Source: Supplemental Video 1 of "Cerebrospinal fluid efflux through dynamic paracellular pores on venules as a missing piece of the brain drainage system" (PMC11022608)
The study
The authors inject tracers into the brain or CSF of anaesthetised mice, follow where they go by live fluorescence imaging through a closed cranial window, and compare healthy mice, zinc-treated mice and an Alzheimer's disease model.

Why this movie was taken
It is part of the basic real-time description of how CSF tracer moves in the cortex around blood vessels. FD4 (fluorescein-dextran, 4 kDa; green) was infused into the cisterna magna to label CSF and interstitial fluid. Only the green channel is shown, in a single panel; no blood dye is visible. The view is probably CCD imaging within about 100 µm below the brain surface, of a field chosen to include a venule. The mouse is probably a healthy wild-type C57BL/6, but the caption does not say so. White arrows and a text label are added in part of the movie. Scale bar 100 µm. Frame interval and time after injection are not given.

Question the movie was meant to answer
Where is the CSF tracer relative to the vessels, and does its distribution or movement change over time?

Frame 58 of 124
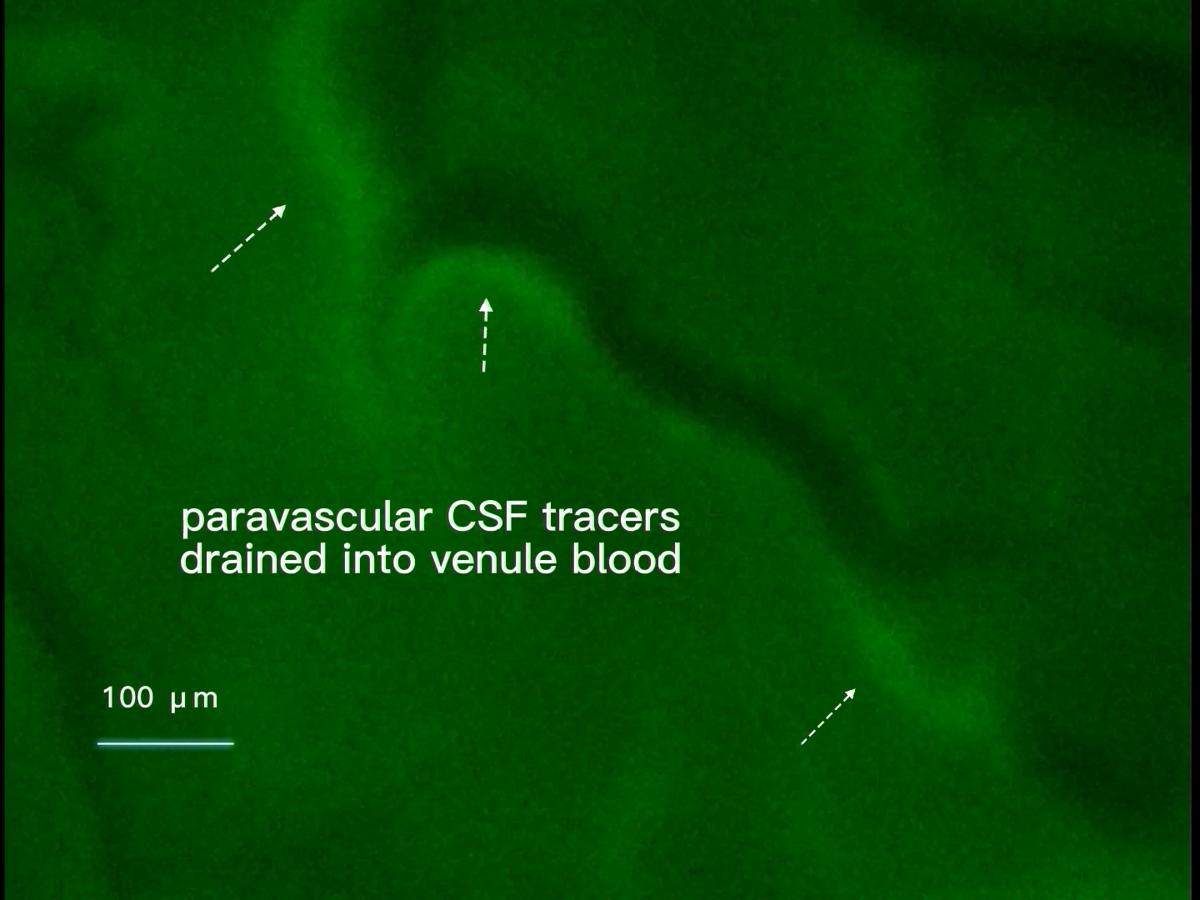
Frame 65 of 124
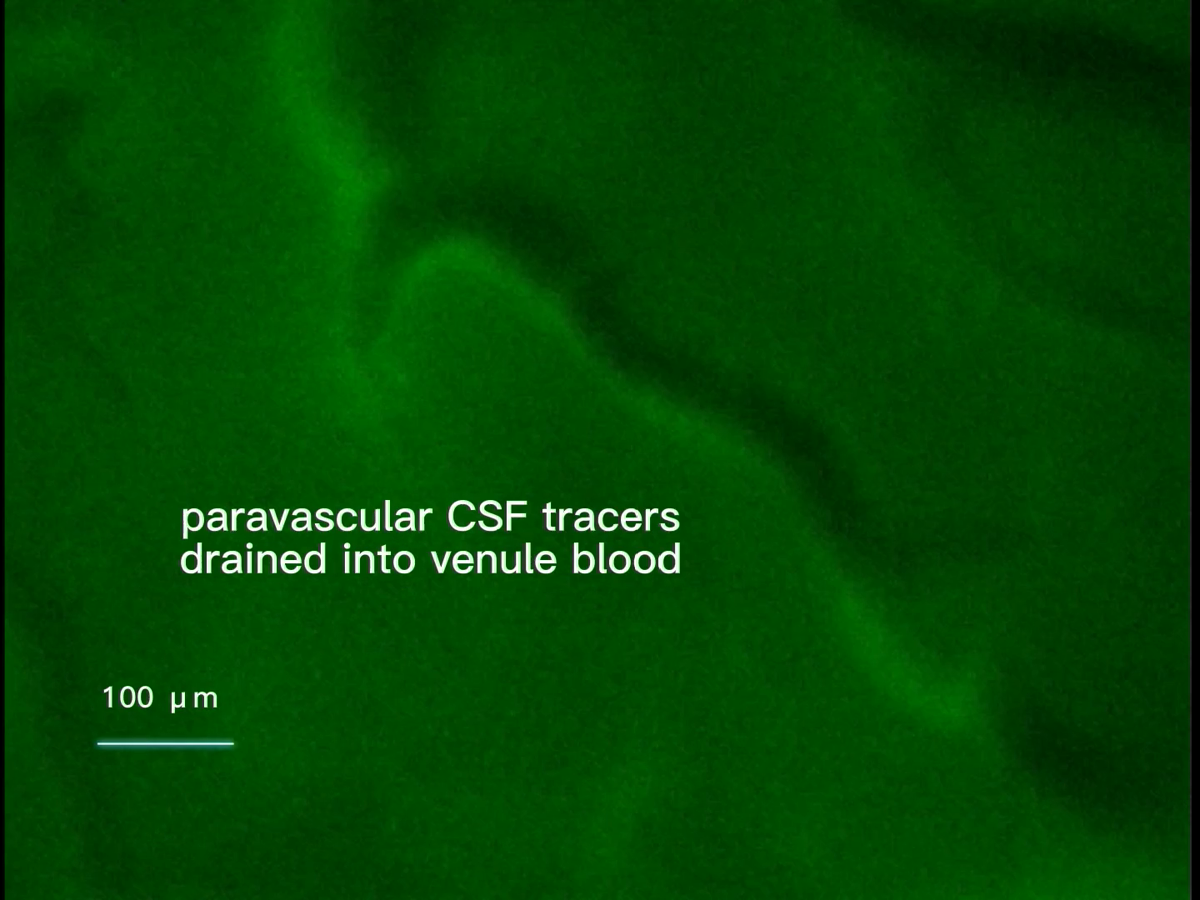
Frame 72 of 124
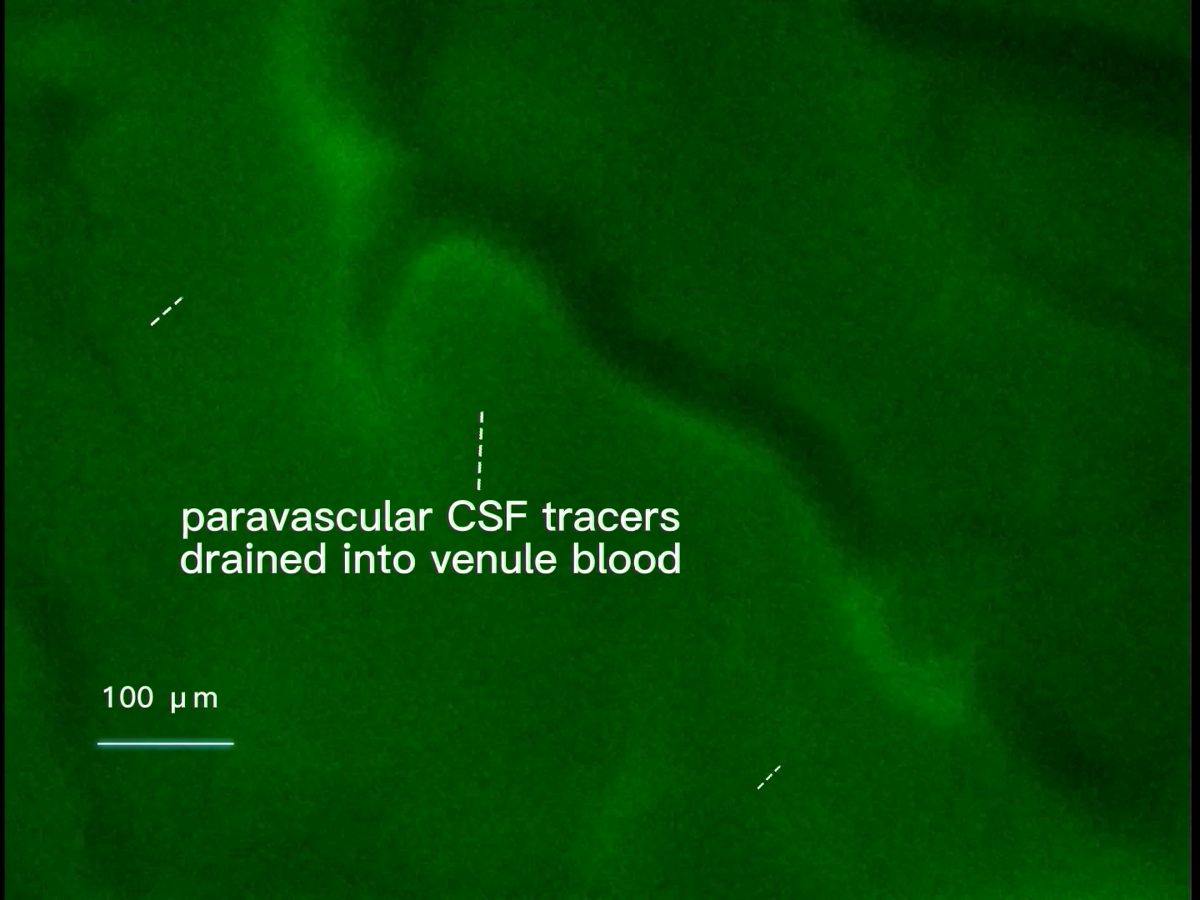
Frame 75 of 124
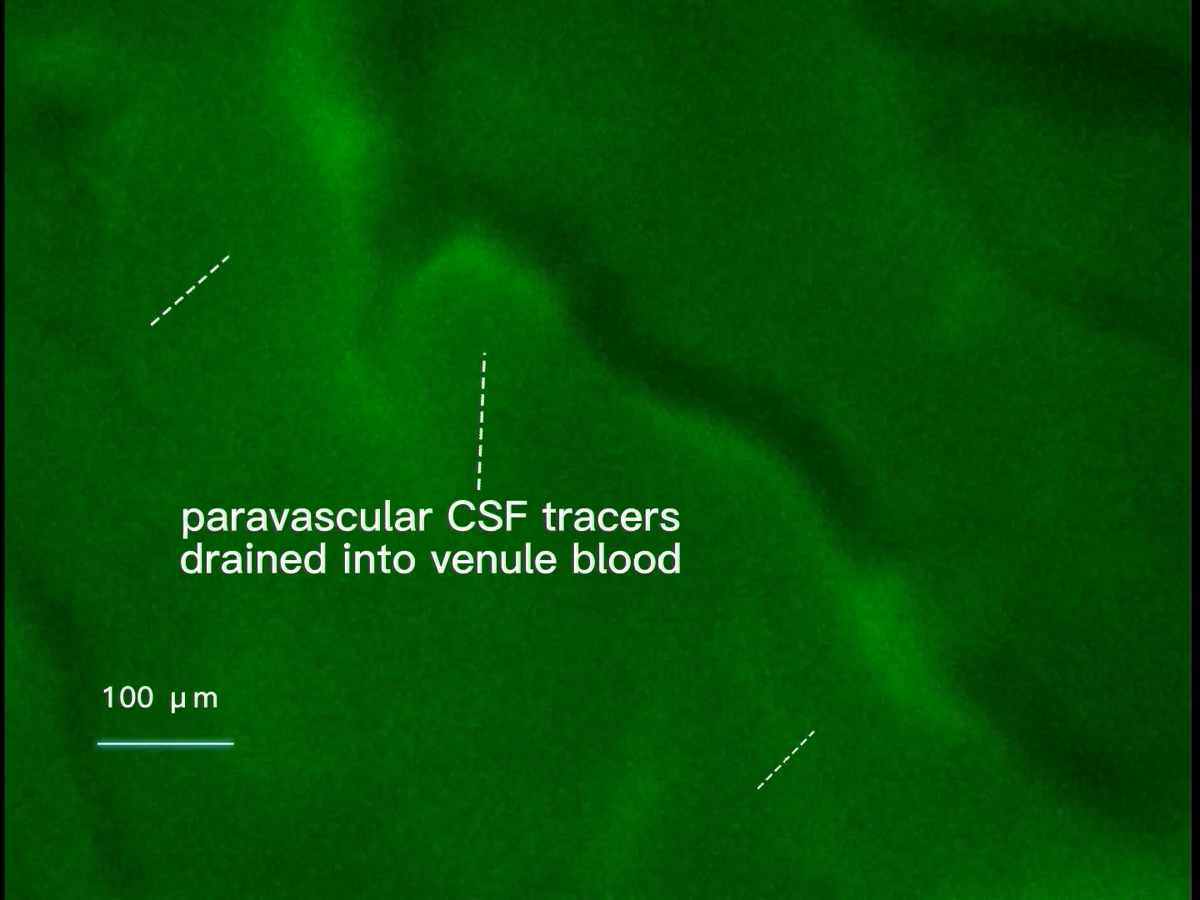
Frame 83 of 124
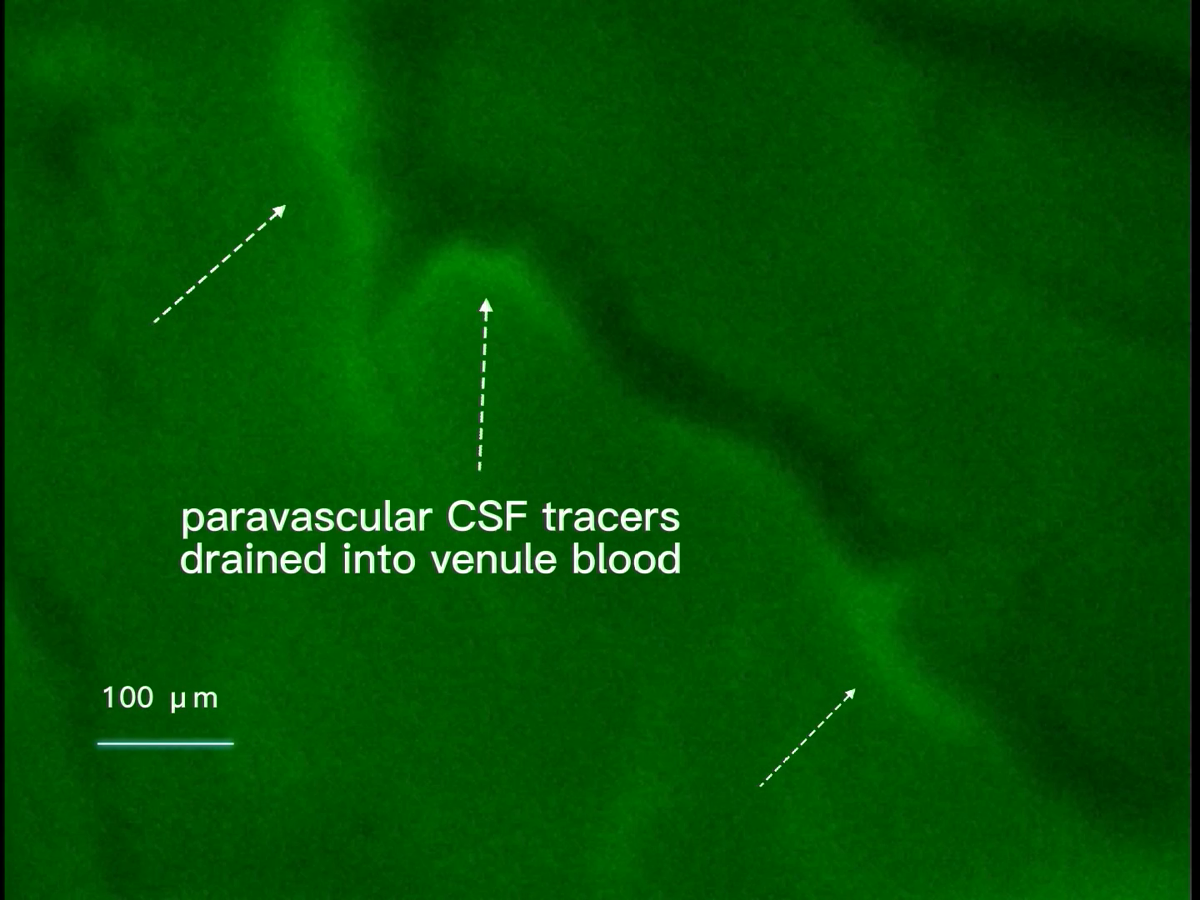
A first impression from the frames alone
Tracer bulges travel away from the cleft in both directions along one vessel. Seen: a knot on the band moves away from the cleft (about frames 64-90, and a second at 93-122). Bulges on the arch move from its crest along the shoulder and rim toward the patch (about 72-88, 88-106 and 111-124). Tissue and distant vessels stay nearly still. Established: tributaries normally converge in a venule, so blood passing a junction leaves in one direction. Inference: opposite travel is hard to explain by tracer carried in one collecting blood stream. It fits better with a paravascular or wall deformation spreading from the branch, a diverging junction (an arteriole or a venous anastomosis), or aliasing of a faster rhythm. This tests the drainage label more directly than the shape changes alone.

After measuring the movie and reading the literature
Tracer bulges leave one branch point both ways
At one vessel junction in one movie, bulges on the bright edge of fluorescent brain fluid travel in opposite directions away from a branch, which is awkward for a single collecting bloodstream, but without frame times or a blood label neither the cause nor the true direction can be told.

The tests that would settle the cause - a plasma dye, flow direction, vessel identity and frame times - cannot be run on this movie, so what follows is a confirmed movement with an untested cause, at one junction in one mouse.

A dark vessel runs from the top of the field to the lower right, edged by bright CSF tracer. A dark cleft, probably a small branch, joins it near the upper left. The first reader saw bulges leave this cleft both ways. The pixels agree. The file holds 35 distinct images. Along the straightened edge, 3 of 3 bright stripes on the band run outward; on the arch one complete stripe and one cut off by the end do so. From decoded frame 58, 100% of paired lags on the band and 97% on the arch point outward and none inward; the pairs overlap. Speeds are 17 and 24 px per source frame, about 13 and 18 um; brightness scores exceed every shuffle. Periods are similar, about 13-14 source frames, over two and a half cycles. Distant vessels are nearly still.

Several results limit this. Before frame 58 the arch has no consistent direction. Scoring the arch by edge position only ties the highest shuffle. The arms are out of step near the cleft, and the cleft itself shows no clear direction. Videos 2 and 3 do not show the effect, though Video 2 is too short to test the rhythm.

The patch at lower right moves inward, so motion parts at the cleft and meets again near another thin branch. High on the band, the tracer's outer margin sways with its inner margin (r 0.52-0.84), but not lower down at y 140-160.

A single stream collecting tributaries should pass a junction one way, so opposite travel is awkward for the simple reading of the label. The sway leans me toward a moving wall or paravascular sheet, about 40%. A junction that splits blood flow explains the symmetric bright streams and the outward brightening of the lumen, about 30%. Aliasing, about 20%, could make ordinary convergence look like divergence; with a shared rhythm it would reverse both arms together. So 'opposite' is the firmer part and 'outward' depends on the missing frame interval.

The passages read describe Video 1 only as aggregate flow around walls, and Figure 1D shows a still of what appears to be this field. Travelling vasomotion, even opposite-directed in neighbouring arterioles, is already described. What remains new is the two-way departure of tracer bulges from one junction. It is a caution about calling this movement drainage, not evidence that drainage is absent.

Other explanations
1. Diverging blood flow (arteriole or venous anastomosis) carrying tracer-rich or cell-poor streams, about 30%. FOR: bright streams lie on the two cleft-side walls as streams split from the branch would; lumen-core brightening moves out both ways; motion meets again near the thin right-hand branch, a source-and-sink layout. AGAINST: outer-edge sway at y 20-100; small displacement per frame unless imaging was fast; no directed motion resolved in the cleft itself.
2. Ordinary venous confluence reversed by aliasing of a faster rhythm, about 20%. FOR: interval unknown; similar periods on both arms, so one shared rhythm would reverse both together and make convergence look like divergence. AGAINST: bulges keep their shape for about 10 source frames and lag-1 autocorrelation is 0.6-0.7. These only show that the sampled sequence is smooth, which an aliased periodic rhythm also can be. If the rhythm is shared, 'opposite' survives aliasing and 'outward' does not; with 2.5 cycles a shared rhythm is not proven.
3. Drift, focus, gain or annotation artefact, under 5%. AGAINST: distant vessels still, gain normalised, arms move in different directions.
Remaining about 5%: something else.

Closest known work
Nearest opened: PMC12361817 (passages), laser speckle in awake mice. Its introduction states that vasomotion waves run along single cortical arterioles at hundreds of um/s and that neighbouring arterioles can propagate in opposite directions, citing Broggini 2024 (PMC11257831) and Munting 2023 (PMC10581232), neither opened. Same: travelling, opposite-directed vessel waves. Differs: arterioles, diameter or flow, no CSF tracer. Left as new: tracer-edge bulges leaving one junction along both limbs, in one movie.
PMC7979157 (opened, passages): pulsatile CSF flow beside pial arteries, cardiac cycle driving the oscillation, respiration not dominant. Differs: particle tracking, arteries, no bulges leaving a branch.
Not opened, abstracts only: PMC6242982 (wall speed matches CSF speed), PMC7713425 (model of peristaltic perivascular flow), PMC11291892 (labelled spaces less frequent around veins).
Seven searches showed no tracer bulges diverging from a venular junction; titles and abstracts only.

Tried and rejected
Phase-correlation drift check: static text locked two windows at zero and the top-right window was unstable, so it was not used; the temporal SD map served instead. Half-movie alignment scores and all rim alignment scores returned NaN; replaced by pairwise lags. Edge displacement close to the cleft and at the patch is unreliable because there is no single edge, and the arch edge score only ties the highest shuffle. Edge SD on control vessels (2-6 px) is mostly detection noise, so small far-wall shifts cannot be excluded; near the junction and crest the far edge varies more (8-10 px at y 160-200; 8.2 px across the arch), where the lumen is wide and the edge poorly defined. Optical flow shows direction on band and patch but is weak on arch and rim. The cleft kymograph is unclear.

